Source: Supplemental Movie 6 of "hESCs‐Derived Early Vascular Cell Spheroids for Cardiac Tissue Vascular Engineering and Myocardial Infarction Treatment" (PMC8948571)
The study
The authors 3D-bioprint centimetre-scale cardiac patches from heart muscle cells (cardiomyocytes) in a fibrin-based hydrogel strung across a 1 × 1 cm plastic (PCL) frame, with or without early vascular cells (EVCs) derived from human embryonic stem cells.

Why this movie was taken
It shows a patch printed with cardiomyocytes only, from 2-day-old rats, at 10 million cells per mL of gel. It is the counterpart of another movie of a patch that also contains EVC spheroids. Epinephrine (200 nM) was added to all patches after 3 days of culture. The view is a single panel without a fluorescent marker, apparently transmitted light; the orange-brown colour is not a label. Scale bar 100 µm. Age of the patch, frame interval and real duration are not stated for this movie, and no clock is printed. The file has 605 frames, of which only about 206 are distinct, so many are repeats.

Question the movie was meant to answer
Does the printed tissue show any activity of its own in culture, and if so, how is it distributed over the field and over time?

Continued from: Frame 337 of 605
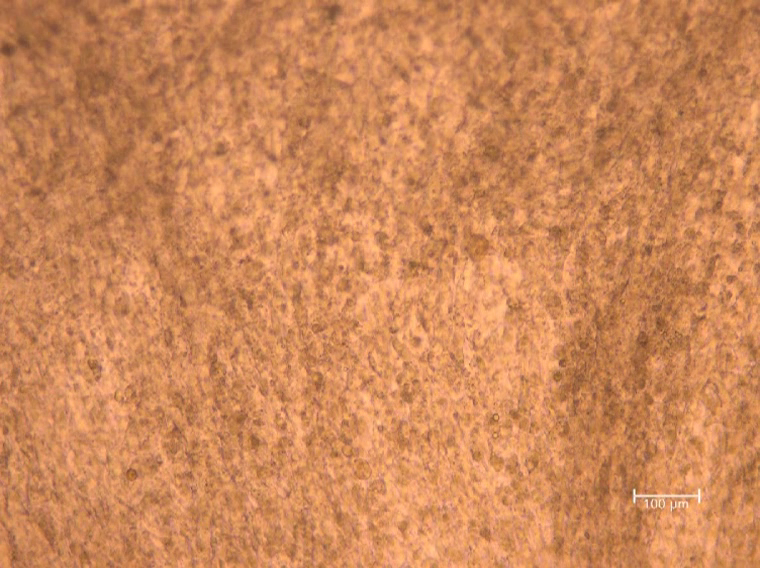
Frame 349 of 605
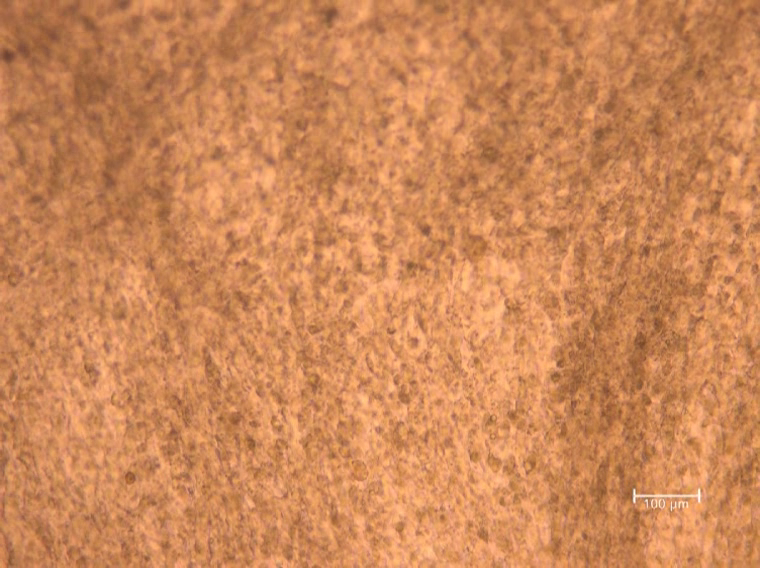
The heart tissue begins another beat with the preliminary pull and is caught at the handover between its two phases. Cells hold their resting places at first. From about frame 341 the whole field shifts away from the dark zone, reaching about 3–4 µm sideways and 4 µm along the grain at the centre, with little difference between regions. This is opposite in direction to the main stroke, so the main stroke has not yet started to carry the field past rest.

By frame 349 the regions have parted company. The far upper corner has gone on to about 9 µm along the grain, lower left to about 6 µm, while the centre and dark zone have slipped back to about 2 µm. Cells near the far corner are therefore squeezed together, as local shortening there would do. One reading is that cells on that side contract first and drag the passive field toward them, and cells in or beyond the dark zone then begin to pull back; elastic coupling through fibrin would make both visible everywhere. No cell twitches alone.

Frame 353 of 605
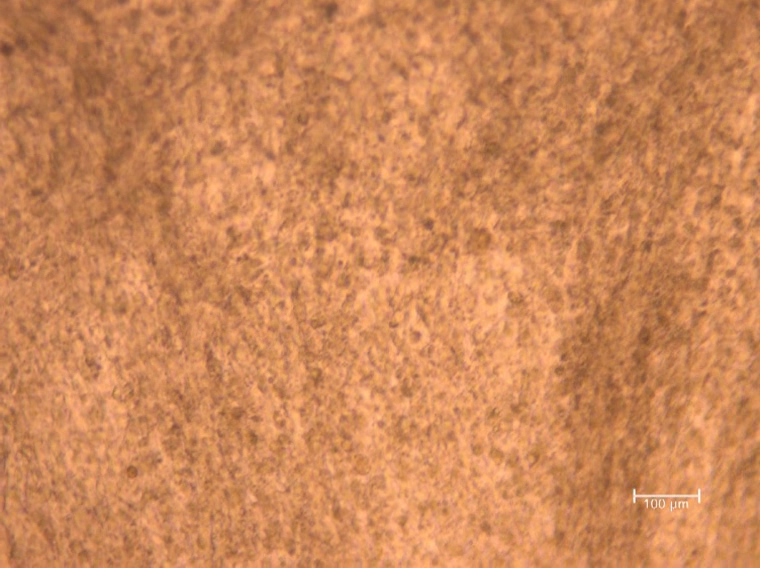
The heart tissue makes the fast part of its contraction stroke, caught in flight. It holds the handover position for a moment, then jumps. The dark zone and the tissue beyond it smear diagonally along the direction of travel, as expected when shortening is quick within one exposure. The tissue moves toward and past the dark zone, so this is the outward stroke, and it reverses the preliminary pull seen at frame 349.

Cells move about 8–10 µm along the grain in every region, including the far upper corner, which turns back last. The sideways part grows from almost nothing in that corner to 1–3 µm at the upper middle, lower left and centre and 6 µm in the dark zone. At the end the dark zone is about 9 µm beyond rest along the grain but only about 2 µm sideways, so the stroke has further to go. Strong, near-simultaneous crossbridge force in or beyond the dark zone, passed on through fibrin, probably explains this. The jump favours a normal beat over gel settling. No cell twitches alone.

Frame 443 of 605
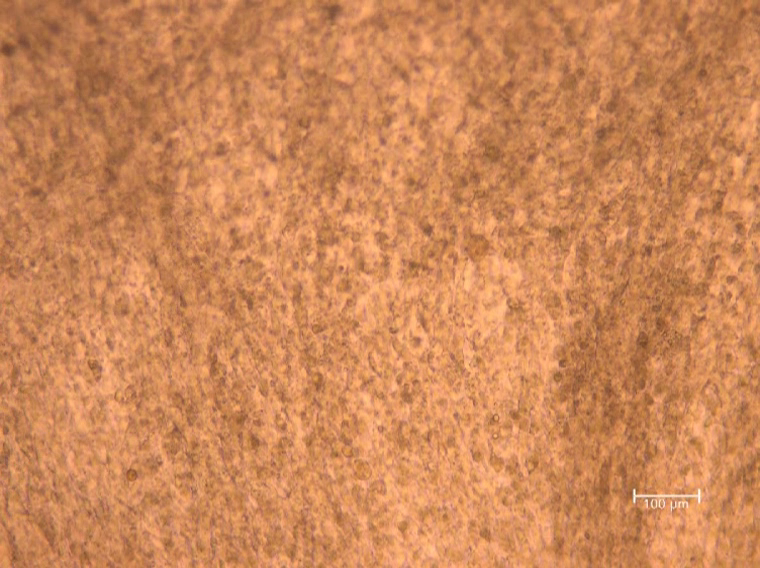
The heart tissue finishes the beat caught in flight, makes a second full beat soon after, and then settles into a long rest. The first stroke peaks near frame 357 with the dark zone about 9–10 µm sideways and 14 µm along the grain beyond rest, and recoils by about frame 367. Without a pause, the preliminary pull builds again to about 3 µm sideways and 4 µm along the grain at the centre. The far upper corner reaches about 8 µm, and a second stroke peaks near frame 391, about 12 and 15 µm in the dark zone.

The two strokes are 34 frames apart and the second again swings further sideways, about 7 µm against 4 µm at the centre. This is the third close pair in a row with nearly the same spacing, so the follow-on beat is tightly timed to the one before it. That would suit a re-entrant or triggered beat better than two unrelated pacemakers, though this is a guess from movement alone.

Recoil is complete by about frame 401 and the tissue then holds for some 40 frames, with movements of only a few tenths of a micrometre and no isolated twitching. A slight stir at the very end may be the next beat starting.

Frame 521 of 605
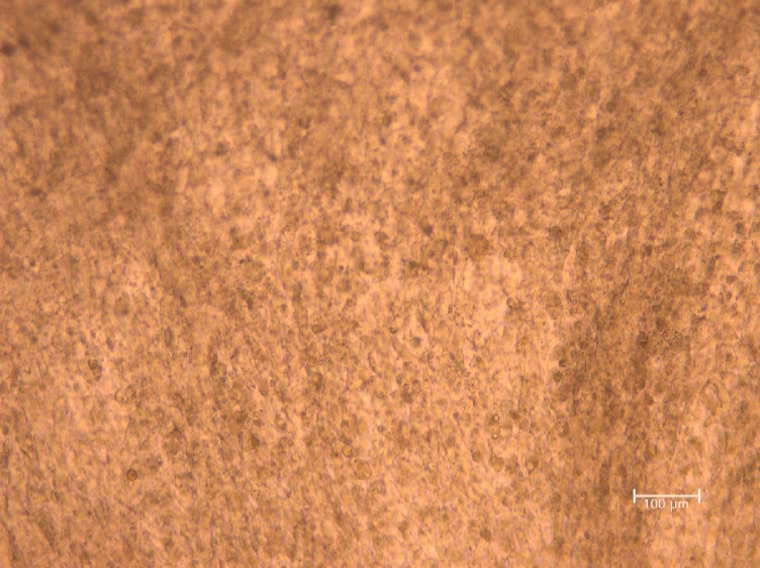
The heart tissue completes one whole beat and then rests, ending almost exactly where it began. The preliminary pull builds slowly, over about 15 frames and at first mainly along the grain, to about 3 µm sideways and 5 µm along the grain at the centre. The far upper corner goes on to about 8 µm while the dark-zone side turns back. The main stroke then peaks near frame 469, with the dark zone about 10 µm sideways and 15 µm along the grain beyond rest, the centre about 4–5 and 11 µm, and the far corner about 5 µm along the grain. Smearing in the dark zone marks the fast phase, and rounded cells there sharpen again as the tissue recoils by about frame 479.

The tissue then rests for about 40 frames with almost no residual shift, so fibrin and its frame recoil elastically once crossbridges detach.

This stroke comes about 78 frames after the last, the longest gap so far, and no partner follows it. The follow-on beat of the earlier pairs is therefore not obligatory. No cell twitches alone during rest, and electrical and mechanical sharing still cannot be separated.

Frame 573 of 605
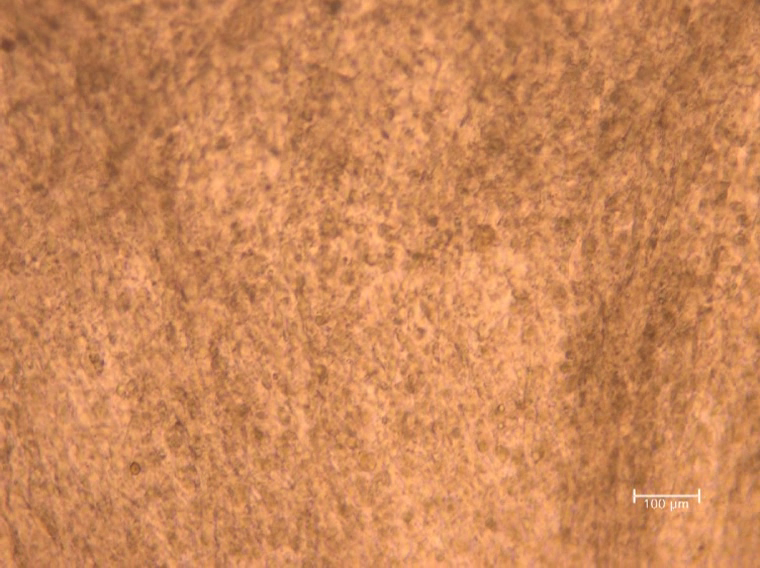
The heart tissue makes two beats in close succession, the second still near its peak at the end. The preliminary pull comes on quickly, the far upper corner reaches about 10 µm along the grain, and the first main stroke peaks near frame 540 with the dark zone about 10 µm sideways and 14 µm along the grain beyond rest. The diagonal smear just before that peak is this stroke in flight. The tissue recoils to near rest by about frame 550, but it does not stop there. A new preliminary pull develops at once, and a second stroke carries the dark zone about 11 µm sideways and 15 µm along the grain, the centre about 6 and 12 µm, and the far corner about 1 and 6 µm.

The two strokes are about 34 frames apart, whereas about 71 frames separate the first from the stroke near frame 469. The pairing seen before therefore returns after a single beat, with nearly the same spacing. The tissue is thus driven recurrently but in groups, and the gaps between groups have grown since the early part of the movie. No cell twitches alone between beats, though shared motion may still be mechanical.

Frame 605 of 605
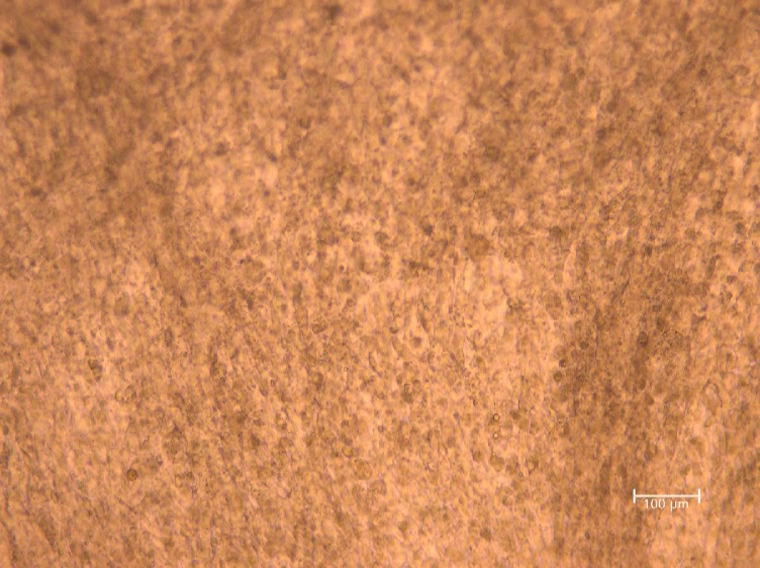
The heart tissue relaxes from its last stroke and ends the movie at rest. The stroke goes slightly further just after frame 573, reaching about 12–13 µm sideways and 15 µm along the grain in the dark zone. Recoil then brings all regions back by about frame 585, with rounded cells beside the dark zone sharpening. Detaching crossbridges and elastic fibrin probably drive this return.

Cells move back about 15–16 µm along the grain in the dark zone, 13 µm at the centre, 10 µm at the upper middle and only about 6 µm in the far corner. The sideways part falls in the same order, from about 10 µm to almost none. The pull of the main stroke therefore seems to arise in or beyond the dark zone, whereas the preliminary pull belongs to the other side. Cells finish within about 1 µm of their earlier resting places.

Overall, this cardiomyocyte-only patch very probably beats spontaneously and repeatedly as one connected body, without isolated twitching. It made 13 strokes in this movie, mostly in close pairs separated by pauses. Its rate in real time, epinephrine's contribution and any electrical coupling remain undetermined.

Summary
The patch is a gel of newborn rat heart cells that very probably contracts spontaneously and recoils. Known cardiomyocyte physiology explains how: calcium-triggered myofilaments shorten, crossbridges detach, and stretched fibrin pulls the tissue back. The movie shows only the mechanical outcome.

The tissue makes 13 strokes, peaking near frames 9, 39, 77, 111, 157, 191, 256, 292, 357, 391, 469, 540 and 574. Every stroke with its start in view has two phases, and frame 1 already lies between them. First the whole field shifts about 5 µm away from the dark zone, almost without deforming. The dark-zone side then turns back while the far upper corner continues to 8–10 µm. A fast main stroke follows, carrying the dark zone 9–13 µm sideways and 13–15 µm along the grain beyond rest, but the far corner only about 4–8 µm, mainly along the grain. Recoil takes about 6–10 frames and returns cells to within about 1 µm. Frames 1 and 349 are the preliminary pull, not rest or the foot of the main stroke. Rounded cells soften and smear during strokes but are not replaced by another layer.

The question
Yes: the tissue very probably has activity of its own. The same two-phase sequence repeats 12–13 times with the same regions leading, and cells in the far corner draw together by about 1–3% in area during each of six beats mapped. Drift, bumps or refocusing would hardly do this. The whole field takes part, unevenly, and no separate movement of any patch above about 0.7 µm was found during the rests checked.

In time, beats come mostly in pairs. Partners are 30–36 frames apart; gaps between successive groups lengthen from 38 and 46 to 65–78 frames, and the beat at 469 is single. Full rests of about 35–45 frames occur from frame 201 on. They are real pauses, because slow settling and the fading lamp continue through them. Rate in real time cannot be given without the frame interval. Shared motion alone does not prove electrical coupling; a separate calcium movie of a cardiomyocyte-only patch shows calcium rising across the field within a few frames at irregular intervals, which supports it for such patches. Epinephrine's effect cannot be judged without an untreated comparison.

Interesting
1. Each beat pulls one way and then the other, and the far corner turns last. Two groups of cells contracting in sequence, or a contraction crossing the patch, could do this. In dyssynchronous hearts, early-activated muscle shortens first and is then stretched by late-activated muscle [PMC10716988]. The patch with EVC spheroids also shows displacement in opposite directions within each beat. I am sure of the order, unsure of the cause. Wide-field calcium imaging with displacement tracking, with and without blebbistatin, would test it.

2. The beats are paired. The nearly constant gap within pairs suggests a triggered or re-entrant second beat; in five of six pairs it swings further sideways at the centre. Neonatal rat cultures on soft silicone show more activation sites and less regular beating than on glass, and isoproterenol made the rhythm steadier in some of them [PMC4452796]. The pairing is well supported, its cause is a guess. Voltage mapping before and after epinephrine could separate these.

3. Sideways motion grows toward the dark zone, where smearing is strongest. Contractile cells may be concentrated there or beyond it, or tethering and tilt may differ. The gradient is firm, its source is not. Wider-field strain maps followed by troponin and connexin 43 staining could locate and connect the active cells.

